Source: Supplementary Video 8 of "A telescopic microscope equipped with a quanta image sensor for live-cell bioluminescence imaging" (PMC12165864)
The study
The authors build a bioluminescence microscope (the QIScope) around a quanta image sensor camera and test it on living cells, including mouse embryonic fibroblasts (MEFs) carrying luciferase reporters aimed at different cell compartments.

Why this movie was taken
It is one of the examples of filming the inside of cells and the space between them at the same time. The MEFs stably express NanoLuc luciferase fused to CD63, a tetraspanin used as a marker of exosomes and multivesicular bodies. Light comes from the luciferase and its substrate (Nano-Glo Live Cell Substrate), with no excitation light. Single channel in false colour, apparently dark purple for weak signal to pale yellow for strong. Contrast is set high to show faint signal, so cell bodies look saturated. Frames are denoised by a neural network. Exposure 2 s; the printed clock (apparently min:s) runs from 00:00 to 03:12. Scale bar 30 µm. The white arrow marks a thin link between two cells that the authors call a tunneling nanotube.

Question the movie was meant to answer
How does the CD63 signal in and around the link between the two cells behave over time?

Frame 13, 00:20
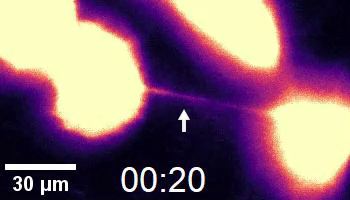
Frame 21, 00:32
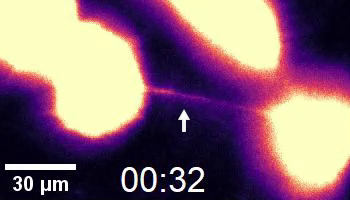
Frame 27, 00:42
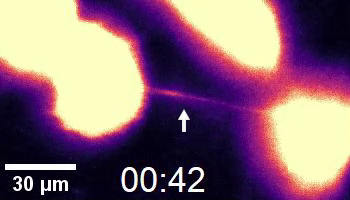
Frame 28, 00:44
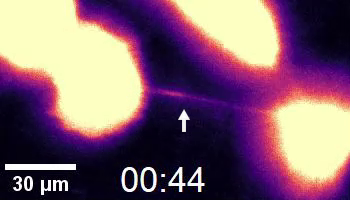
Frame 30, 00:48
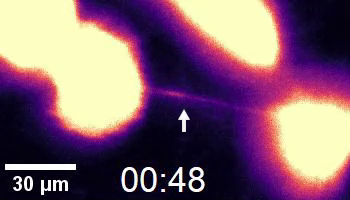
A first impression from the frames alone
One CD63-rich segment travels about 30 µm one way along the link without steadily lengthening. Seen: the brightest stretch of the link starts beside the left-hand cell. It lies near 7 µm at 00:32, 16 µm at 01:06, 25 µm at 02:00 and almost 35 µm at 03:12. It mostly stays 6-9 µm long, and no clear reversal occurs across several whole-field brightness steps. Known: a protein diffusing freely in membrane would spread without a sustained shift of its centre. Inference: a vesicle train, an elongated endosome or a membrane bulge is being moved as a unit. The background gives only a marker and a link, so the direction, length and pace are unexplained. It is not shown whether the material is inside the tube, in its membrane or on its surface.

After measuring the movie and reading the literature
CD63 cargo glides one way along cell link
In the one link filmed, a bright stretch of CD63-labelled material about 7 µm long slides about 28 µm in one direction in under three minutes, slowing and dimming without clearly lengthening; the paper's own caption already calls this the transfer of a cargo.

This is one event: one segment, one link, one movie. No raw frames, second marker, membrane dye or inhibitor is available, so the cause of movement and the identity of the cargo are untested.

Two fibroblasts carrying luciferase-tagged CD63, a marker of late endosomes and exosomes, are joined by a thin thread. A bright stretch slides along it from the left-hand cell towards the right-hand one. After removing 20 duplicate frames, its centre goes from 5.7 µm at 00:32 to 33.9 µm at 03:12, with no reversal over any 10 s. Length stays near 6.8 µm. It slows from 0.27 to 0.13 µm/s, and its excess light falls by roughly half.

Is it real? Light summed across the thread is highest as the segment is in or beside the window in 5 of 6 windows. The thread 9 µm ahead is equally sharp but 2.7 times dimmer, and brightness steps do not move the segment. Against this, the thread is blurred behind the segment and, early on, far ahead of it; two cell edges change sharpness by up to 1.1 µm; and my lateral control lines carry a weaker moving streak. Focus may therefore add to the dimming, but does not explain the segment alone. Denoising trained on 14 s averages probably exaggerates its length.

Free diffusion of the whole bright pool does not fit: apparent spreading is at most about 0.008 µm²/s. A fraction that spread out faintly would be missed. I infer a carrier: an endosome cluster, a long endosome or a swelling of the tube (65%). Retraction of a strand released from the left cell (18%) is a serious rival, since the base cone vanishes and the thread loses sharpness behind the segment. Vesicles on the outside (10%) also remain possible.

The paper reports the core event: its text and caption call it transfer of CD63-labelled cargo through a tunnelling nanotube, seen before by fluorescence. Fig. 3, Extended Data Figs 7 and 8 and the supplement text showed no measurement of it. The film ends about 15 µm short of the right-hand cell's bright edge, so arrival is not shown; saturation hides the origin.

The nearest other paper opened, PMC11035862, gives organelle speeds of 0.5-8 µm/min in nanotubes, against 8-16 here. None of the 4 other movies opened shows a comparable link, so repetition is untested. What is left as new is a set of numbers for the authors' own example.

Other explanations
1. Retraction of a strand released from the left cell, or bulk membrane being drawn in: about 18%. For: the left base cone vanishes as the segment leaves; smooth slowing; the link is already 2.6-3.5 µm wide 6-9 µm behind the segment, and late in the film 3.9-4.7 µm wide 7-10 µm behind. Against: a continuous thread remains visible behind; at the left end strong broadening (about 4 µm) comes more than a minute after passage; texture ahead moves at only 0.04 µm/s against 0.13 for the segment (weak, static haze biases this to zero). Not excluded.
2. Extracellular vesicles carried on the outside: about 10%. For: inside and outside are not separable; EVs moving along the outside of bridges are reported. Against: needs a coherent chain several micrometres long.
3. A focal-plane crossing sliding along a tilted link: about 5%. For: the sharp zone partly travels with the segment; two cell edges change sharpness by up to 1.1 µm. Against: the link 9 µm ahead is equally narrow and 2.7 times dimmer; width-summed light moves too. Rejected as sole cause; may add to the brightness loss and the blurred tail.
4. Free membrane diffusion of the whole bright pool: <1%. Apparent D at most about 0.008 µm²/s against roughly 0.1 expected (established knowledge), and the centre moves. The lost half could still have spread into a faint pedestal, which this fit would miss.
5. Denoising or display artefact: about 1%. Position ignores brightness steps; the network sees three frames only. Raw frames were not available.

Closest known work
PMC12165864 (source, opened): the same event, named as cargo transfer; no measurement found.
Nearest other paper opened: PMC11035862: living H28 cells; mitochondria in nanotubes at median 1.4 µm/min (0.8-8.14), Nile Red puncta at 0.76 and 4.86 µm/min, with membrane bulging. Same: organelles moving along links at comparable or lower speeds. Differs: compact cargo, no CD63 in the passages searched.
PMC11762852 (opened): lysosome/endosome cargo in bridges between prostate cancer cells, both directions, and EVs along the outside. No speed in the passages searched.
Left as new after these: only numbers for one event (slowing, about half the excess light lost, no clear lengthening).
Abstract only: PMC7018976, bead-like nanotube swellings from protein aggregation, theory; PMC6334941, solid bodies moving in membrane tubes, theory; PMC7544914, Rab35 and vesicle transfer; PMC11234280, CD9-labelled EV transfer needs nanotubes.
Refs 57 and 58 were not identified or read.

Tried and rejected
First ridge search locked on to the printed arrow and the wrong row; the axis was moved by about 7 pixels and refitted. Brightness steps as cause of the movement: rejected. Focus crossing as sole cause: rejected, though a focus contribution remains. Cell drift: edges move at most about 1.6 µm. Motion smear as sole cause of length: rejected. A second moving feature ahead or behind: none clear. The lines beside the link were meant as a blank control and failed as one, carrying a weaker copy of the streak, taken as a halo. Late width-summed light behind the segment: unreliable fit. Square-root-of-time path fits best (rms 0.30 µm) but not decisively over an exponential (0.38), so no law is claimed.

